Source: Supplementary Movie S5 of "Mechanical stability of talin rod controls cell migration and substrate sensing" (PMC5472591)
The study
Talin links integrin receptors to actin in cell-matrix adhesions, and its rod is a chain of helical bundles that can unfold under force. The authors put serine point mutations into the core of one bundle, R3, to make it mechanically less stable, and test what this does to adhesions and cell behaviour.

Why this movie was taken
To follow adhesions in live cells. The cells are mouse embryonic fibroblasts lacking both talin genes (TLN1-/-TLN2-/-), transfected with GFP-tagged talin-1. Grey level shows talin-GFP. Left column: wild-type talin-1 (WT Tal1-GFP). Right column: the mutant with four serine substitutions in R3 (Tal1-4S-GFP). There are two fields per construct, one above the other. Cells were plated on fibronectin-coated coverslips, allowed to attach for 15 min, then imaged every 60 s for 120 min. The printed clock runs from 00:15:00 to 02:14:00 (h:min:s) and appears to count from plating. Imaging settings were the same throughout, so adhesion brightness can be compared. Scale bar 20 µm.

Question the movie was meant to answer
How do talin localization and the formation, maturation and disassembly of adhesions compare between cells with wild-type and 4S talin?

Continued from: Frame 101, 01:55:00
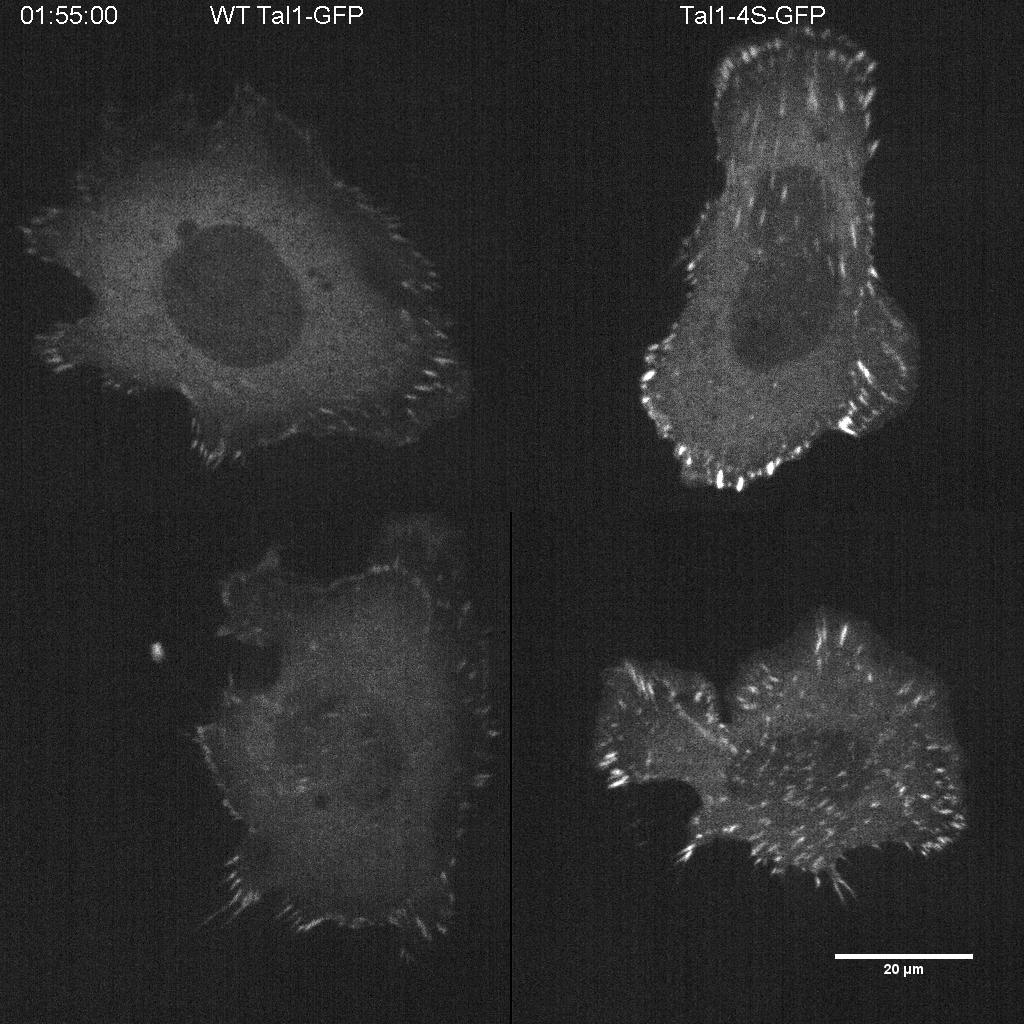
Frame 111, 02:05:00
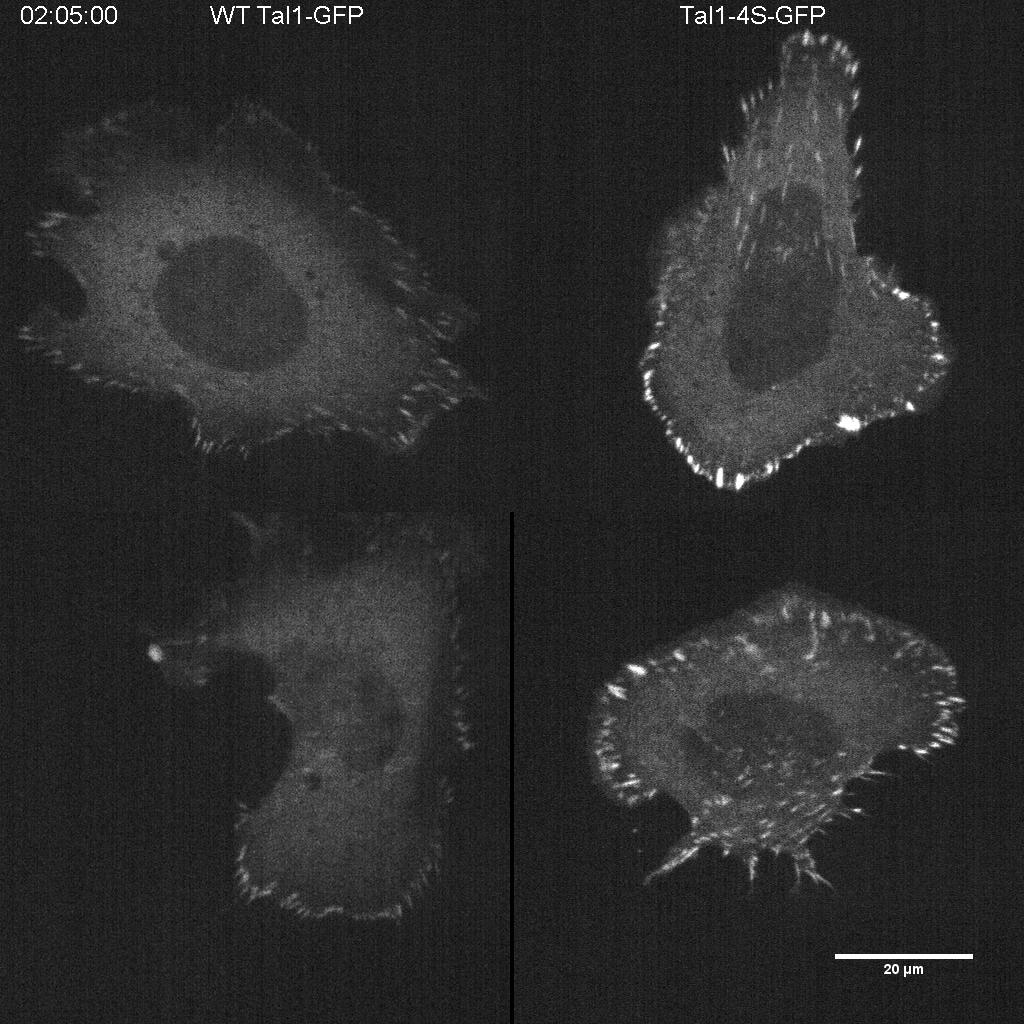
The lower 4S cell turns its patchwork of lobes into one broad front opposite a contracted rear. Its notch closes by 1:57, and talin-4S adhesions then line a nearly continuous convex margin, while one rear flank pulls in 10 µm or more to spiky, adhesion-tipped tethers. The long streak finally fades between about 2:00 and 2:05, after roughly half an hour, so even this stable adhesion disassembles once enclosed, perhaps because tension on it drops. Sub-nuclear clusters thin toward the front but stay dense at the rear, where contraction is probably strongest.

The upper 4S cell narrows its upper end by about half, mostly after 2:00, as lamellae spread on both flanks of its body. Inner adhesions on one side dissolve once new ones line the edge, but one strong cluster and the aligned streaks persist.

The lower wild-type cell opens an arch about 13 µm deep from 1:58 and loses its faint central clusters, while a thin arm reaches its discarded knob by 2:02. The upper wild-type cell only makes small edge protrusions.

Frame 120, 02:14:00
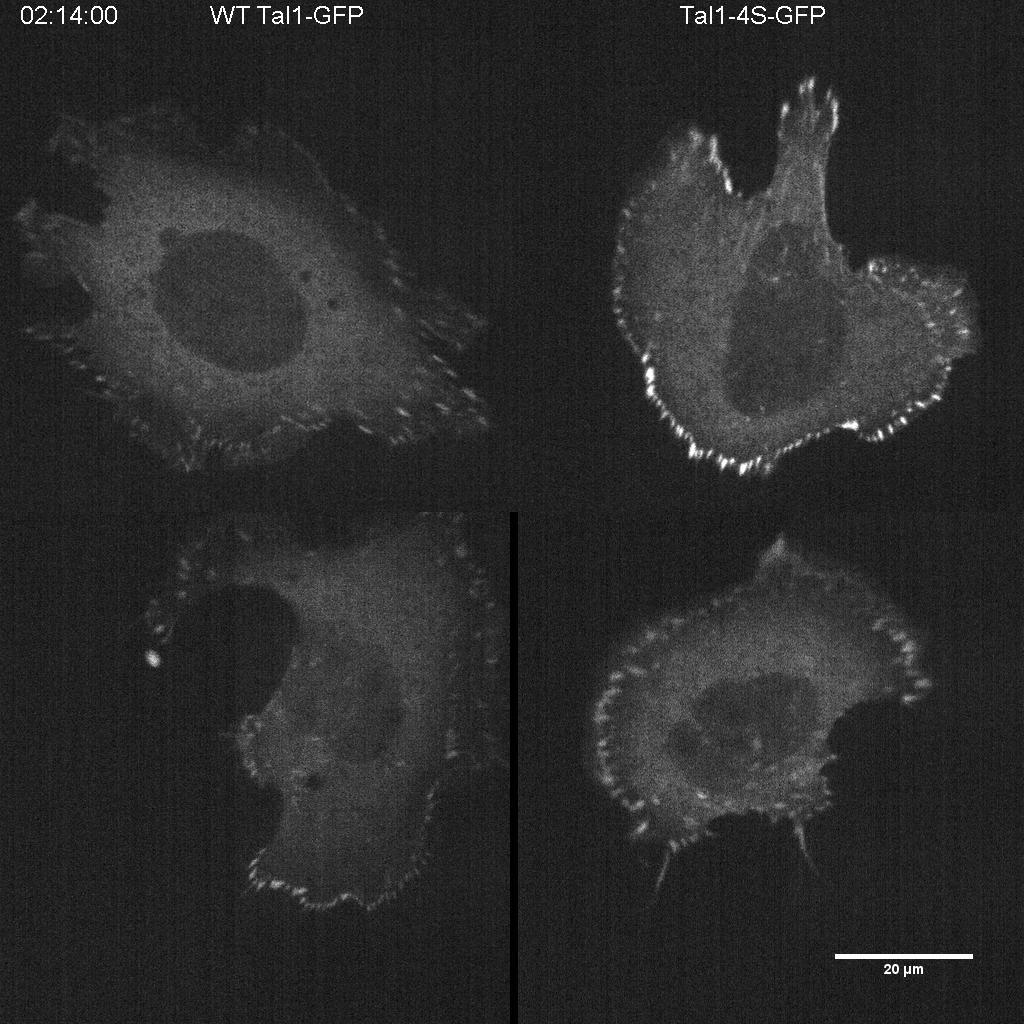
The upper 4S cell dismantles the last of its sub-nuclear adhesions as it shifts from one trailing arm to two spreading flanks. One flank grows a lobe beside the arm, reaching about 9 µm beyond its old edge and lined with strong new talin-4S adhesions; the other spreads about 6 µm past an edge row that stays behind as an inner ring. The arm thins to a neck, its tip withdraws roughly 6 µm, mostly after 2:11, and the streaks along the long axis, about twenty at 2:05, dwindle to a few faint remnants. Its rim stays sharp, so this is probably true disassembly, perhaps as local traction changes. Sub-nuclear persistence was therefore prolonged, not permanent.

The lower 4S cell contracts its rear, opening a notch and thinning its tethers; defocus exaggerates the loss of central clusters. Both wild-type cells advance lamellae past older adhesions while notches deepen elsewhere, and the discarded knob stays fixed. Across these few cells, 4S goes with brighter adhesions that are more abundant centrally, but it does not block turnover or movement.

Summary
Talin couples fibronectin-bound integrins to actin, so adhesions in these talin-null fibroblasts should depend on the GFP-tagged version. At 0:15 wild-type talin is largely cytoplasmic with small marginal adhesions, while talin-4S already fills bright clusters, including beneath the nucleus. All four cells then cycle between protrusion and retraction: lamellae advance, new adhesions form behind their edges, and many older ones dissolve as they are passed. Poorly anchored regions collapse, such as the upper wild-type cell's lobe at about 0:33. Strong anchorage can fail too: the upper 4S cell tears off a lobe at 0:47-0:48, and the lower wild-type cell loses an arm at 1:41-1:49. The upper 4S cell keeps sub-nuclear adhesions for almost two hours, but their membership changes: streaks lying across the cell, some lasting about an hour, fade between 1:10 and 1:35 while a set along its lengthening axis replaces them, then dwindles by 2:14. The lower 4S cell's population falls to about a quarter by 1:20 and doubles again by 1:26. Actomyosin tension probably drives the retractions and the realignment, although neither actin nor force was imaged.

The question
The movie answers this partly. Localization differs clearly: talin-4S adhesions have at least twice the contrast of wild-type ones (some saturate), and clusters away from the edge are several times more numerous, about 130 against 10 per cell at 0:15. Adhesions at the edge are similarly numerous in both. Diffuse talin is not consistently higher in the 4S cells, so expression alone is an unlikely cause. Both talins support formation and disassembly. Maturation differs less clearly: both cell types make elongated adhesions, but 4S ones are brighter and often larger. Edge adhesions followed by rough tracking in the first 40 min last a median of 8-11 min with either talin, and some wild-type ones on a trailing flank last half an hour or more, so general slowing of turnover is not shown; prolonged central retention is. With two cells per construct, different early spreading states, and defocus (both lower cells at about 1:42-1:47 and again near the end, the upper wild-type cell from about 1:16), the movie cannot attribute these differences firmly to R3 stability.

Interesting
First, adhesion lifetime may follow load. A talin-4S streak on a tether lasts about half an hour, including more than ten minutes after a lamella encloses it, then fades by about 2:04; rows elsewhere dissolve once new adhesions form ahead. I am moderately confident of the pattern but not of its cause. Laser-cutting tethers, with a talin tension sensor, would test it.

Second, cells leave talin-bearing material on fibronectin: fixed spots after the 4S tear (visible at 1:11) and a bright wild-type knob (alone at 1:55). The material left behind is clear, but which bond or membrane link broke is unknown. Other migrating cells leave integrin-rich vesicles, migrasomes, from broken retraction fibres [PMC5674152]. Membrane and integrin labels with correlative electron microscopy would show what remains.

Third, sub-nuclear 4S adhesions turn with the cell: in the upper cell their mean direction swings from across its long axis to along it between about 1:10 and 1:39, and the lower cell rebuilds its set partly by spreading over edge adhesions. They could be fibrillar-like adhesions or ones stabilized under low tension; this is a guess, but R3 is one of the talin regions that bind tensin3 [PMC12637021], and deleting R2R3 stabilizes adhesions independently of vinculin [PMC4686655]. Tensin, vinculin and actin labelling, with acute myosin inhibition, would discriminate.

